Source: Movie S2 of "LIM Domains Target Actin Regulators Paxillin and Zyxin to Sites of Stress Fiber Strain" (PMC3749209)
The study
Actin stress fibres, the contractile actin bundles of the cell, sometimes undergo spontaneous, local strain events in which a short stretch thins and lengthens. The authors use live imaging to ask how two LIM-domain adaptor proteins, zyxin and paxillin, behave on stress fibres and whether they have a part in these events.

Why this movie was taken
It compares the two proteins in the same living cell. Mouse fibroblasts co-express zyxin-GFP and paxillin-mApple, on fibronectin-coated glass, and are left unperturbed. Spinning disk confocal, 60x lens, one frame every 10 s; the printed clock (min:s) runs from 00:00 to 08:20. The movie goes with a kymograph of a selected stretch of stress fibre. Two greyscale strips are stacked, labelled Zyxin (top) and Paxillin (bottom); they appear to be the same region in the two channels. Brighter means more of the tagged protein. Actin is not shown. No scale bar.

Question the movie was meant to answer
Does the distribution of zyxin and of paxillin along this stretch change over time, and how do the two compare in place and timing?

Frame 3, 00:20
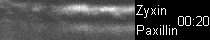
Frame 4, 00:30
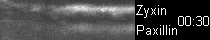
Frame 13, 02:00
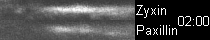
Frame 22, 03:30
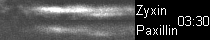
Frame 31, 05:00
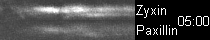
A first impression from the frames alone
Paxillin behaves like a pulse tied to the fast sliding phase, while zyxin behaves like an accumulated, persistent signal. Frames: paxillin goes from haze to a distinct patch by 01:40, is strongest at about 02:20-02:50 and is already falling by 03:30, while zyxin at the same site stays high to about 05:00. The paxillin peak overlaps the time when the small weak-half zyxin patch slides fastest, and paxillin falls as the site slows. Inference: paxillin may report the rate of strain or freshly exposed sites, and zyxin the accumulated or held strain, instead of both reading one shared signal. Unequal off-rates after one common trigger are the simpler rival, and mApple bleaching may add to the late fall. Zyxin's clipped display hides its true peak.

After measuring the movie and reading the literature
Paxillin leaves strained actin bundles before zyxin
In two of two movies showing both proteins, paxillin at a suddenly stretching actin bundle rises and fades sooner than zyxin, as the authors already plotted, but its level does not simply report how fast the bundle stretches.

Tests against the claim come first. The claim that paxillin reports strain rate and zyxin held strain needs the paxillin level to follow sliding speed. It does not. In this event the patch and dark gap slide fastest at 1:50 and paxillin peaks 40-50 s later; at one speed, 2 px/frame, paxillin is about twelve times higher on slowing than on accelerating. In S5, zyxin's gain matches the opening rate better (r 0.92) than paxillin's gain does (0.73), the reverse of the proposal; in S9 the match is poor (0.52). Step and ramp stretch, FRAP and a tag swap in one cell are needed and cannot be run here.

What is seen: when a stress fibre stretches locally, paxillin makes an earlier, shorter pulse than zyxin, in 2 of 2 events that show both proteins (S2, S5). Here paxillin peaks at frame 16-17, is near half or less by frame 31 and almost gone at the end. Zyxin peaks at frame 20, keeps about 0.73 at frame 31 and 0.35 at the end, so it declines too. Treating clipped zyxin pixels as censored changes nothing. A strong bleaching correction moves paxillin's peak by one frame, and paxillin-GFP also decays without zyxin, though more slowly, so bleaching or competition could contribute.

What is inferred: a shared burst of loading followed by unequal loss. Fitting both proteins together, one loss time fails, one loss time with a zyxin delay is better, and unequal loss times without delay reach R2 0.95-0.99 in both events. A further zyxin delay helps in S5 but hardly here. The paper's own mean onset lead of 14 s agrees that paxillin also starts slightly sooner. The molecular cause is untested.

The source paper already shows this. Figure 1F plots this event, Figure 3A the pooled curves, and the text gives the 85 s mean peak lead. Figures 2, 5 and S1 were also opened. Independently, an AFM study found paxillin arriving and leaving earlier, with both proteins carrying TagRFP.

What might remain is that loading of both proteins depends on sliding speed above a threshold. This movie permits it, but a speed-free burst fits as well and S5 and S9 give little support. Overall the observation is real, ordinary and published; the division into rate and held strain is not supported.

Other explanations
1. Paxillin LEVEL reads strain rate (about 5%). Against: best lagged proportional fit R2 0.78, needing a 60 s lag. At 2.0 px/frame paxillin is 4.6 while speeding up and 57 while slowing. S5 level against opening rate r 0.57. S9 r 0.44 for total paxillin, and peak density falls from about frame 13 while sliding stays fast to about frame 24; dilution and PaxLO clipping (up to 121 px sampled) weaken S9. In its favour: in S5 zyxin level anticorrelates with opening rate (r -0.44) while paxillin correlates. An earlier pulse of any cause would give this.
2. Paxillin GAIN follows strain rate while zyxin does not (about 4%). S2 allows a gated version (R2 0.979), but a speed-free burst fits at 0.986, and the gated rule fits zyxin too (0.95). S5 goes the other way: zyxin gain matches opening better (r 0.92, maximum frame 19 against opening maximum frame 18) than paxillin gain (r 0.73, maximum frame 14). S9 r is 0.52.
3. mApple bleaching (under 5%). A 2%/frame correction moves the peak one frame. Paxillin-GFP in S3 falls to 0.26, though more slowly (decay 27 frames, 0.63 at 14 frames after peak, against 0.48 here), so a bleaching share is not excluded.
4. Zyxin clipping (under 5%). Censored fit unchanged.
5. Competition for shared sites, or displacement by zyxin (about 15% as a contributor). Faster paxillin loading without zyxin is reported, and the slower S3 decay would fit, but paxillin still decays without zyxin.

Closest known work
PMC3749209 (source, opened): same event, same order, same plot; no comparison with sliding speed.
PMC3711034 (Watanabe-Nakayama 2013, opened): nearest independent result. In AFM-damaged stress fibres of rat fibroblasts, paxillin arrives and leaves slightly earlier than zyxin, fitted as accumulation then dissociation, both with TagRFP in separate cells. Differs: imposed damage, no strain-rate test in the parts read.
PMC5477492 (Oakes 2017, opened by keyword): zyxin accumulates on local RhoA activation and paxillin behaves similarly; no rate split in the passages found.
PMC11118565 (opened by keyword): zyxin force-dependent patches; no paxillin kinetics in the passages found.
PMC6639384 (abstract opening only): in focal adhesions paxillin is the more stable and zyxin the more transient, the opposite order.
Left as new: nothing established.

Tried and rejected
Level proportional to speed, lags 0-7 (best R2 0.78). Source set by strain level (0.33 paxillin, 0.68 zyxin). Leaky integrator without threshold (0.76 paxillin, 0.82 zyxin). Same loss time with and without delay. Bleaching to 2%/frame. Clipping. ROI choice: 2 of 9 right-shifted ROIs lose most zyxin excess by frame 31 because the patch drifts out. Zyxin 'shoulder rows' withdrawn. Zero-shift correlation of paxillin source with speed (r about 0.9, best of 51 shifts) is weak, since two single bursts align easily. A check failed and was rerun as 39. S4 zyxin is clipped (2950 px), so its level is only qualitative. S1 viewed, not quantified. The S5 clock steps 30 s while Methods and Figure 3B imply 10 s, so S5 is given in frames. S5 flow uses two short regions and is approximate.

